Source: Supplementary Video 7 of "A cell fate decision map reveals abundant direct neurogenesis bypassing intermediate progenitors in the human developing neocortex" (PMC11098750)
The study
The authors film progenitors in slices of human fetal cortex and of cerebral organoids grown from human iPS cells, then fix and stain the same slices for SOX2 (radial glia), EOMES (intermediate progenitors) and NEUN (neurons), to find what each daughter cell became.

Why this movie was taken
It is one of the organoid examples of a dividing bRG cell used to map division modes. No drug treatment is mentioned. The slice was infected with a GFP retrovirus, so infected cells and their descendants appear bright on black; GFP shows cell shape, not fate, and the stains are not in the movie. One greyscale panel, spinning-disk microscope, 20x dry objective; each frame is a maximum projection of an 80-100 µm z-stack. The printed clock, read as hours:minutes, runs from 02:30 to 44:00, about 15 min per distinct frame by our calculation. No scale bar; organoid age is not given for this file.

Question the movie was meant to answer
How do the labelled cell and its daughters behave before, during and after division, so that each daughter can be traced to the fixed, stained slice?

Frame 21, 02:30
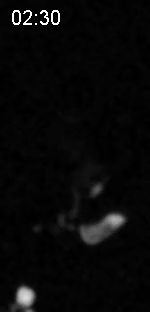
Basal radial glia are neural progenitors that have left the ventricular lining of the developing cortex and divide within the tissue, here in a cerebral organoid slice. Most carry a long basal process, an apical process or both, and keep SOX2 on. In other work, the soma often jumps along its process just before mitosis (mitotic somal translocation), then rounds up and divides. Each daughter may stay a radial glia, become an EOMES-positive intermediate progenitor or become a neuron. Retroviruses of this type generally integrate only in cells that pass through mitosis, so GFP favours cycling cells and their progeny, and fills the cytoplasm to show shape. The experiment follows each daughter until its fate can be read by staining.

The central labelled cell is already remodelling its process and is probably in interphase: its soma is elongated, not rounded for mitosis. From 00:00 a thin process leaves the tapered, dimmer end and spreads into a faint fan, which draws in, forms parallel arms by 01:45 and collapses to a short, kinked strand by 02:30. The rounded, brighter end, opposite the process, is therefore probably the thickest part of the soma, perhaps with the nucleus, and the dimmer part the process base. A small oval body beside the cell is joined to this process by a strand around 00:45 to 01:00, so it is probably a swelling on a branch. A compact round cell lies farther off, with another below it at first; mitotic, unhealthy or process-poor states cannot be told apart by shape.

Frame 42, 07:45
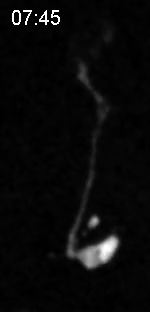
The cell extends a long process toward what may be the pial side, although pial direction cannot be confirmed here. The short strand at its narrow, dimmer end becomes a continuous fibre with a sharp bend. Its swollen tip advances quickly until about 04:15, roughly 60 µm in 1 h 45 min, then changes shape, with faint extensions reaching farther by 06:00 and a kink by 07:45. This resembles growth-cone-like exploration, probably driven by actin at the tip and microtubules along the shaft. Rising GFP may also reveal existing thin stretches, but the swelling's displacement supports real growth.

The soma neither rounds nor divides, and it does not climb the fibre; its slow shift matches that of the distant round neighbour while both are in view, so it is probably tissue drift.

The boundary between the bright and dim parts of the body sharpens. The fibre continues out of the dim part, which fits one cell whose thick soma tapers into a process base; two overlapping cells remain possible, but nothing splits the outline.

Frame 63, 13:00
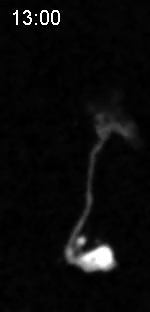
The cell stops extending its process and partly pulls it back, while the tip keeps exploring. The fibre's projected length falls by roughly a quarter, with the farthest faint extensions lost by 08:30 and slower, fluctuating shortening afterwards. Its narrow end becomes a broad, branching fan that repeatedly changes shape and turns sideways by 13:00. Actin-driven protrusion probably continues there without enough stable adhesion or microtubule support for net advance. Tilting in depth could also foreshorten the fibre.

The soma changes shape but neither rounds fully nor splits, nor does it climb the fibre, so this is still probably interphase. At 10:30 a notch separates the bright part from the dimmer one, which could mark the step from soma to process base or the edge of an overlapping cell. By 13:00 the bright region has spread into the dim part and the boundary is blurred, which favours one deforming cell.

The small oval body beside the cell closes on the fibre's bend by about 10 µm relative to the soma since 02:30, so it moves by more than tissue drift. Its size suggests a fragment or process swelling rather than a whole cell.

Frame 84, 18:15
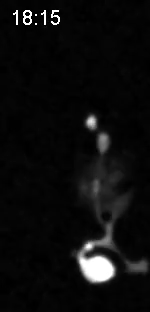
The cell rebuilds its processes and then rounds up, which may be preparation for mitosis. The soma is a smooth oval until about 14:45, turns angular and elongated as veils and small spikes form around it, and becomes smooth and compact again within 15 minutes, between 17:30 and 17:45. That speed suits the rise in actomyosin tension and loosened adhesion of mitotic rounding. It has not split, it keeps a neck and processes, and saturated GFP hides any chromosomes, so an interphase rounding remains possible. The soma does not climb the fibre.

The exploratory fan condenses into a club by 14:45 and into two swellings by 18:15, while the shaft between them and the soma grows faint and beaded. The tip stays roughly where it was, so the fibre is thinning rather than retracting, perhaps as cytoplasm redistributes or the distal part begins to be pruned. Meanwhile, thin veils come and go around the proximal bend from 14:00, and by 18:15 a side branch with a broad end is distinct.

The single compact outline makes two cells unlikely, because the dimmer part has shrunk to a neck continuous with the fibre, though saturation could hide a boundary. The small body now overlies the fibre, consistent with a swelling on it.

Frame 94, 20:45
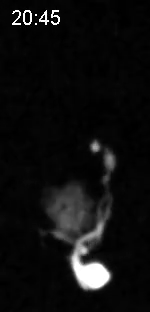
The cell thickens its process base and redirects large, thin protrusions, but it does not divide. Its soma stays compact for two and a half hours, keeps a stout neck throughout and ends as a teardrop, so the rounding at 18:15 now looks more like an interphase shape change than mitotic entry, although a delayed division is not excluded.

Broad veils flank the shaft at 18:45, shift mostly to the opposite side by 19:30 and persist there as a wide sheet to 20:45. A stalk seems to join this sheet to the proximal fibre around 20:00, suggesting actin-driven lamellar exploration, though a dim overlapping cell is possible. The side branch is lost by 18:45, leaving an apparently isolated remnant that shrinks away as it nears the fibre, probably a retracting tip on an invisibly thin tether.

The shaft nearly vanishes at 19:30, then refills as parallel strands, which weakens the pruning idea. Its swollen tips move modestly toward the soma, consistent with slow retraction or tilting in depth.

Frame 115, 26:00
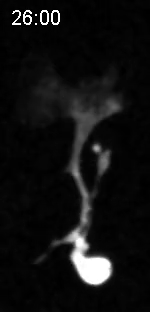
The cell builds a new main process and keeps its older fibre as a side branch. The lamellar sheet beside the shaft narrows onto a stalk at the process base by 21:30, then spreads again as veils beside the old tip from 21:45. After 23:30 the front pushes past that tip, and by 26:00 a stout shaft carries a broad fan well beyond it. This continuity makes the separate dim cell considered earlier unlikely. Two strands run from the base from 22:00. One thickens into the new shaft, while the thinner one leads to the old swollen tips and is still traceable beside it at 25:45; where they look like one shaft at 26:00, they probably overlap.

Side branches are mostly trialled and lost: one is long at 24:15 and little more than a spike at 25:00, when another ends in a bright bulb that has disappeared by 26:00, suggesting retraction. A branch at the process base is present from about 22:00. The old swollen tips barely move, so they are probably anchored.

The soma neither climbs nor divides and keeps its compact outline and neck, which fits continued interphase.

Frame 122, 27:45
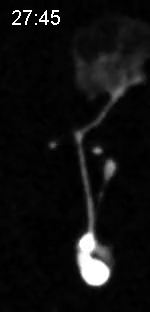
The cell chooses between two competing branches of its leading process. At 26:15 and 26:30 the broad fan divides into two lobes. By 27:00 one has collapsed into a thin, beaded side branch, while the other carries the fan onward. The losing branch withdraws to a bulb on a fading tether, and the winner lengthens behind its fan. Actin protrusion with better adhesion or microtubule entry probably decides the winner. The kept shaft thins and straightens up to a sharp bend at the old fork, suggesting tension between anchored points.

At the process base, the long-lasting side branch is lost by 27:00. The neck then gathers into a bright swelling, and a thin veil appears beside it at 27:30. Such a swelling can precede somal translocation in other migrating cells, but here the soma stays put, neither rounding further nor dividing.

The older fibre again stands clear of the main shaft, from the base to its anchored swollen tips, so the cell still carries two processes of different age.

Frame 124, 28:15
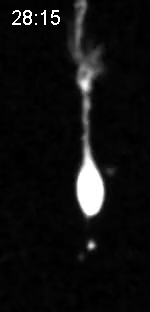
The cell now carries out a somal translocation, the first in this movie. At 28:00 the neck swelling and soma have merged into a teardrop, its rear barely advanced; by 28:15 the soma is a streamlined ovoid about 45 µm farther along, more than one body length up its leading process. The shaft ahead shortens while the fan's base shifts far less, so drift alone cannot explain the jump. The neck swelling at 27:45 therefore probably was preparation. In other work, such jumps in bRG cells need ROCK and myosin II (PMC6710321), so actomyosin contraction probably drives this one.

The fan collapses into a narrower process reaching out of view, and the bend straightens, consistent with tension along an anchored process. The older fibre is mostly lost, perhaps absorbed, leaving a faint spot where its swollen tip had been anchored. Two spots uncovered behind the soma lie within a few µm of the small round body and a bead seen on the process base at 24:15, before the neck swelling hid them. They are therefore probably older material left in place rather than cytoplasm shed by this jump. A short trailing tip points toward them.

This could be mitotic somal translocation, but the soma has neither rounded nor divided, so interphase migration remains possible.

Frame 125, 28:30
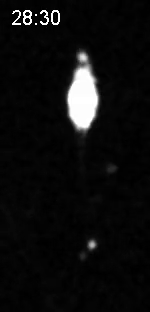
The cell continues its somal translocation, faster than in the previous interval: within 15 minutes the soma advances by about 59 µm, well over one body length, along the line of its leading process. The spots behind it and the faint remnant beside its old position hardly move, so this is the cell's own motion, not tissue drift. The soma now occupies the site of the former swelling at the fan's base and has probably absorbed it.

Nearly all the visible leading process disappears at the same time, leaving a short bulb at the soma's front. Cytoplasm probably flowed back into the cell as the distal process retracted, although an extremely thin fibre could remain undetected. Actomyosin contraction could drive both the soma's advance and this retraction. A barely visible strand trails behind, perhaps a thin rear process. The spots stay put and do not follow the cell, as expected of older fragments anchored in the tissue.

The soma is elongated and tapered at both ends, with no rounding or cleavage, so mitotic somal translocation remains plausible but unproven.

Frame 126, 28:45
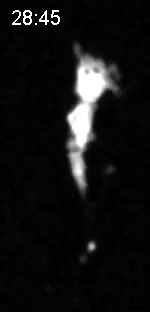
The cell has probably divided, just after its translocation. In one 15-minute step the single ovoid becomes two bright bodies joined at a narrow waist, while the spots behind stay put, so drift is not responsible. A waist lying across the migration axis suits a cytokinetic furrow, with the spindle along the process, as often reported for bRG cells after mitotic somal translocation. If so, the ovoid at 28:30 may already have been in late mitosis, its chromosomes hidden by saturated GFP.

The two parts differ: the front one is broad, with a spike and side veils, while the rear one is angular and spreads back about a body length, along the earlier faint strand, into a thick tapering tail. Such rapid process regrowth fits respreading after mitosis. Two dark holes in the front body are probably vacuoles.

Without visible rounding, an interphase cell constricted between nucleus and front swelling, or two abutting cells separating, remains possible; lasting separation would decide. Fate cannot be read here.

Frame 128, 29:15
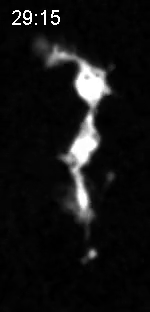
The two presumed daughters move apart, which strengthens the case for division at 28:45. Their bodies become well over half again as far apart, mostly because the rear one moves back along its tail while the front one stays put and rounds up. The waist becomes a thin, dimmer neck, with the rear cell tapering toward it. This fits a late cytokinetic bridge stretched as the daughters respread, but the bridge has not visibly broken, so abscission is unproven and one constricted cell is not fully excluded.

Both daughters rebuild processes at opposite poles. The front one extends a branched spike by 29:00, which becomes a thicker, bent process with a forked end by 29:15, while its side veils shrink. The rear one's tail nearly reaches the trailing spots at 29:00, then its bulk condenses into a swelling with a veil, leaving a thin strand. A faint strand also links the side remnant toward this tail, so that remnant is probably tethered rather than shed. Similar bipolar shapes do not reveal fate.

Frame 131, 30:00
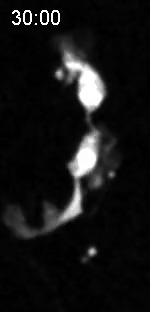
The two presumed daughters are now almost separate. The neck between them becomes a fine, slightly bent thread by 30:00, although their bodies are barely farther apart. Cytoplasm has therefore probably withdrawn from it, as in a maturing cytokinetic bridge, which further weakens the one-cell reading. The thread still looks continuous, so abscission is not shown.

The rear daughter redirects its process. By 29:30 the swelling sits at the process end and sends a broad veil sideways. By 29:45 a curved shaft with a two-lobed fan has formed there, advancing more slowly and thickening to 30:00. The sharp corner stays near the old tip, probably an adhesion point, while the thin strand toward the trailing spots disappears. Actin protrusion probably led the turn and microtubules followed. A second veil arches beside its soma, then shrinks to patches.

The front daughter becomes a teardrop, loses its side spikes and shortens one fork into a bulb, probably a retracting branch. The other fork remains its leading process.

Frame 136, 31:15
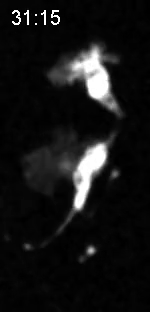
The two presumed daughters continue to separate, but abscission still cannot be confirmed. Their thread becomes faint and beaded by 30:30 and bows sideways. By 31:15 the front daughter's new tapered tail and a thin spike from the rear daughter point at the same spot, with almost no signal between them. One bead could be a midbody, but GFP cannot identify it, and an undetectably thin link may persist.

The rear daughter draws its process back: the fan is gone by 30:15, then the distal shaft thins to a beaded thread while its tip moves little, suggesting anchorage. The proximal shaft thickens and by 31:15 is continuous with the soma, probably through returning cytoplasm. Its side veil condenses into a short branch touching the side remnant, then vanishes, while a broad sheet grows on the opposite side, suggesting that actin protrusion is relocating.

The front daughter keeps a changing fan, which becomes several branches plus a broad sideways veil. Both cells are still exploring, and neither shape reveals fate.

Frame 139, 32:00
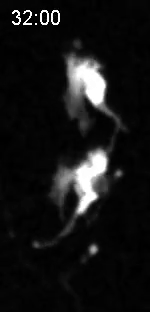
The two presumed daughters are probably still linked, so abscission remains unproven. The gap at 31:15 fills with a faint strand carrying a bead by 31:30 to 31:45, and by 32:00 a thin line again runs from the rear daughter to the front daughter's narrowing tail. The link was probably just too thin to detect, although two separate processes touching would look alike. It bends sharply where they meet, with a short spur beyond, suggesting local adhesion.

Both somata stay near their places while their lamellae reorganise. The front daughter's sideways veil swings back alongside its soma toward its sister. The rear daughter sends a brighter stalk into its broad sheet by 31:30; the sheet then shrinks into a denser veil, probably as the lamella retracts and thickens. A small rounded veil appears opposite, beside the side remnant, and the cell body becomes kinked.

The rear daughter's distal process thickens somewhat up to a nearly stationary tip, so the earlier thinning was at least partly reversible; whether this process will be kept cannot yet be told.

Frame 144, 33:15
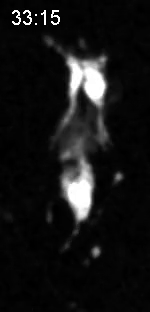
The two daughters rebuild their facing sides, and the thread between them is no longer traceable. It is faint and beaded at 32:30. By 32:45 a dim sheet fills the gap, so abscission is possible but could be hidden by overlap.

The sheet appears against the rear daughter at 32:15. From 32:45 a stalk links it to that soma, which suggests a new actin-rich lamella, although some may belong to the front daughter. Meanwhile the rear soma becomes compact and slides roughly 10 µm away from its sister while the trailing spots stay put, ruling out simple drift. Its old side veil is lost, leaving a shrinking remnant. Its rear process shortens by roughly half, probably as its cytoplasm returns to the advancing soma.

The front daughter condenses its veil into a second rearward process by 32:30, probably as microtubules enter and the lamella retracts. A bright swelling at its base is distinct from the soma by 33:15, and a thin opposite branch lengthens. Swelling alone does not establish another translocation or fate.

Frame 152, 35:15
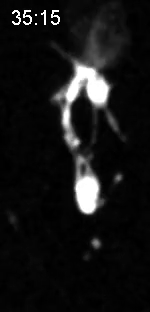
The rear daughter reverses its visible polarity. Its outward process is only faint at 34:00 and gone by 34:30, and the soma smooths into an oval, while one or two thin processes reach toward its sister. Cytoplasm probably returns to the soma as the old process retracts, though a very fine fibre could remain.

The front daughter thickens one rearward process, and its swollen tip meets or overlaps the rear daughter's process at 34:15, then draws back slightly. A thin connection still spans the gap, so contact between sisters, a persistent bridge or simple overlap in projection are all possible, and abscission remains unresolved.

The sheet between them stays with the front daughter's process at 34:00 as the rear daughter separates, so it was probably mostly the front daughter's lamella, not the rear's as suggested at 33:15. As that sheet disappears, a large, dim veil spreads from her opposite pole from 34:15, suggesting that actin protrusion has relocated. The rear soma slides several µm farther from her sister until 34:45, then starts back toward her by 35:15, so its movement turns soon after its polarity does. Neither soma jumps, and fate cannot be read.

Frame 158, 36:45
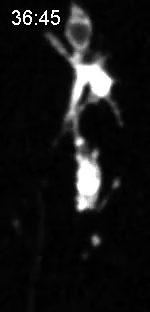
The front daughter gathers in the broad veil at her outer pole. It narrows to a column by 35:45, then from 36:00 becomes a thin-walled loop on a stalk, drawn closer to her soma by 36:45. Actin protrusion probably gives way to myosin-driven retraction. The loop's darker centre could be a large vacuole or macropinosome, or an unlabelled cell wrapped by the lamella.

Her rearward process thins toward a stationary, bright bead next to the rear daughter, suggesting anchorage, while a side branch swings rearward, lengthens and fades. The second thin strand between the sisters breaks into beads and is lost by 36:30. If that was the bridge, abscission is possible, but the bead contact or overlap leaves it unresolved.

The rear daughter's soma hardly moves relative to the trailing spots, so its return toward her sister pauses. A rear lobe re-forms from 36:30, so the polarity reversal noted at 35:15 was not exclusive. A faint long fibre nearby cannot be assigned to either cell. Neither daughter's fate is readable.

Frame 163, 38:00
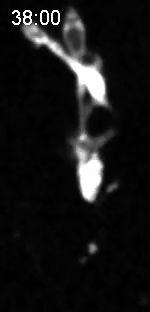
The front daughter switches her main process from the side facing her sister to her outer pole. The slanting outer process, thin at 37:00, gains a swollen tip by 37:15, then lengthens and thickens until it merges with a spindle-shaped soma. Over the same period her rearward process fades from a thick shaft to a thin strand that still reaches the bead, and the small branch near it shortens. Microtubules and cytoplasm are probably being redirected into the new process.

The loop keeps its dark centre and narrows only slightly, even as its stalk shifts. Such persistence makes a macropinosome less likely, leaving a stable vacuole or a lamella around an unlabelled cell.

The rear daughter's rear lobe pinches into a bulb at 37:15 and is gone by 37:30, so the re-formed rear lobe noted at 36:45 was short-lived. As it goes, her soma moves roughly 10 µm away from the trailing spots and toward her sister, and smooths to an oval. Faint veils appear at her sister-facing pole and, by 38:00, condense into a short side branch, probably renewed actin protrusion. The sisters remain in contact or overlap, so abscission and fate stay unresolved.

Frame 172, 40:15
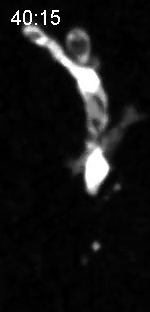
The front daughter rebuilds her process toward her sister while keeping the outer one, so the polarity switch noted at 38:00 was incomplete and she is now bipolar. By 38:30 a second strand runs from her soma to the bead, making a fork. From 39:00 GFP-filled cytoplasm spreads between its arms, and by 40:15 it is a broad sheet with holes. Cytoplasm probably flows in from the soma, whose bright part shrinks, as actin-rich membrane bridges the gap. Her loop rounds up and draws close to her soma, its dark centre intact, probably by stalk retraction.

The rear daughter's short side branch is lost by 38:30. She then probes both flanks: a blunt branch at 39:30 thins and withdraws, while opposite it a faint veil becomes a long, fan-tipped process by 40:15, probably hers, though its base overlaps her sister's sheet. Her soma becomes angular and tapers toward her sister.

Neither soma jumps or rounds for mitosis, but the rear daughter's trailing end draws forward by roughly another 10 µm, so she keeps creeping toward her sister. The sisters still touch or overlap, leaving abscission and fate unresolved.

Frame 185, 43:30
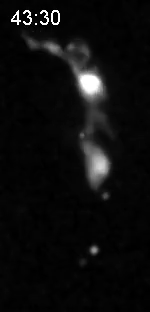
The rear daughter makes a brief, large sideways exploration and then withdraws it. A dim veil appears beside her at 40:45 and by 41:15 is a broad, branched fan joined by a fine stalk to her sister-facing pole. By 42:00 it has narrowed to a straight process, by 43:00 only a stub remains, and by 43:30 that is no longer visible. Actin protrusion probably outran stable adhesion and microtubule support. Her opposite fan-tipped process is not traceable from 40:45; later veils there join the front daughter's sheet, so its assignment to the rear daughter at 40:15 is doubtful.

The front daughter's holey sheet breaks into strands, her outer process thins and becomes kinked, and her soma grows compact and rounder by 43:00, probably as cytoplasm returns. The mother's soma also became compact for hours without dividing, so this is not evidence of mitosis. Her loop, dark centre intact, settles against the process base.

At 43:30 the rear daughter loses about half her signal and the front one a third, but the trailing spots keep theirs, so a drop in illumination is not the cause. Similar brief dips at 40:45 and 42:45 reversed within half an hour, which fits shifts in depth better than GFP loss. A faint beaded strand still spans the sisters, leaving abscission and fate unresolved.

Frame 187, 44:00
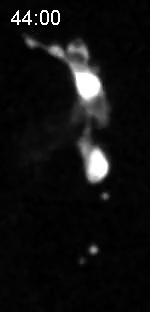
Both daughters keep remodelling their processes while their somata stay put. The front daughter's brightness has recovered by 44:00 and the rear daughter's only partly, so the dip at 43:30 was not lasting GFP loss, although its cause is unproven. The front daughter pulls the long edge of her sister-facing lamella back, leaving a shorter, two-lobed skirt by 44:00. At her opposite pole, cytoplasm fills the angle between process base and loop, while the outer process thins between two swellings, probably as cytoplasm redistributes unevenly along it. The loop's dark centre persists.

The rear daughter's tapered rear end rounds off, leaving a compact oval with a stout process toward her sister. A very dim veil spreads sideways near that process at 43:45 and is more diffuse by 44:00, probably another brief actin-driven exploration, although its owner is unclear. The contact bead is no longer distinct, perhaps merged into her process tip, yet a fine strand still reaches the front daughter's skirt, so abscission remains unproven.

About 15 hours after the presumed division, the two bodies remain separate, strongly supporting division, and neither has visibly divided again. Their shapes do not reveal fate; SOX2, EOMES and NEUN staining must decide.

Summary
Basal radial glia are cortical progenitors that extend processes through the tissue and often move the soma along one just before mitosis. Here the labelled cell spent about 25 hours remodelling while its soma stayed almost in place. It extended a fibre by 07:45 and partly withdrew it by 13:00. Its soma became compact at 17:45 and stayed so for about eight hours without dividing, which argues against mitotic rounding. By 26:00 it had built a new, stout process ending in a broad fan, beside the older fibre. Actin probably drove the exploration, and microtubules probably stabilised the surviving branches.

After the process base swelled at 27:45, the soma jumped forward by roughly 100 µm between 28:00 and 28:30, probably by actomyosin contraction, and most of the visible leading process disappeared. Two joined bodies appeared at 28:45 and moved apart by 29:15. Both rebuilt processes within the hour, then repeatedly switched or restored their polarity. The rear daughter first slid away from her sister, until 34:45, then crept roughly 20 µm back by 40:15. At 44:00 the front daughter had a long outer process and a sister-facing skirt, and the rear daughter was a compact oval with one stout process toward her sister.

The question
The movie answers the question partly. It clearly shows a long exploratory phase (to 27:45), a translocation (28:00 to 28:30) and two lasting bodies from 28:45, which strongly supports division along the migration axis. Another organoid movie from this study, labelled as mitotic somal translocation, shows a similar sequence: a fast jump, a smooth ovoid with almost no visible process, then two bodies. Both daughters remodel without another jump or a visible second division, so each can be followed by position to 44:00, the last frame available for matching to the fixed slice. The trailing spots, probably older fragments rather than cytoplasm shed in the jump, offer a local landmark. Mitosis itself is unresolved, because no clear rounding is seen at the division and saturated GFP hides chromosomes. Abscission is not shown either. Fate, and so division mode, needs SOX2, EOMES and NEUN staining.

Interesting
First, the leading process seemed to collapse during the jump, and both daughters then grew processes. In most bRG divisions described elsewhere the upper cell keeps the basal process (PMC6710321), so fibre inheritance may be less simple here. I am moderately confident, since a very thin fibre could have escaped detection. Membrane-targeted GFP with a chromosome label, imaged every one to two minutes, would test this and time mitosis.

Second, a thread or contact linked the sisters, with gaps, for about 15 hours, and the rear daughter moved back toward her sister while it did. It could be delayed abscission or renewed sister contact, which might carry signals or pull. Confidence is low because projection can mimic contact. Midbody markers such as CEP55, photobleaching of GFP in one sister, or electron microscopy would distinguish these.

Third, the front daughter's loop kept its dark centre from 36:00 to 44:00. It may be a stable vacuole or a lamella wrapped around an unlabelled cell, possibly a debris-clearing or adhesive contact. The persistence is clear, the meaning is not. Unprojected z-stacks, a nuclear dye and a fluid-phase tracer would help.

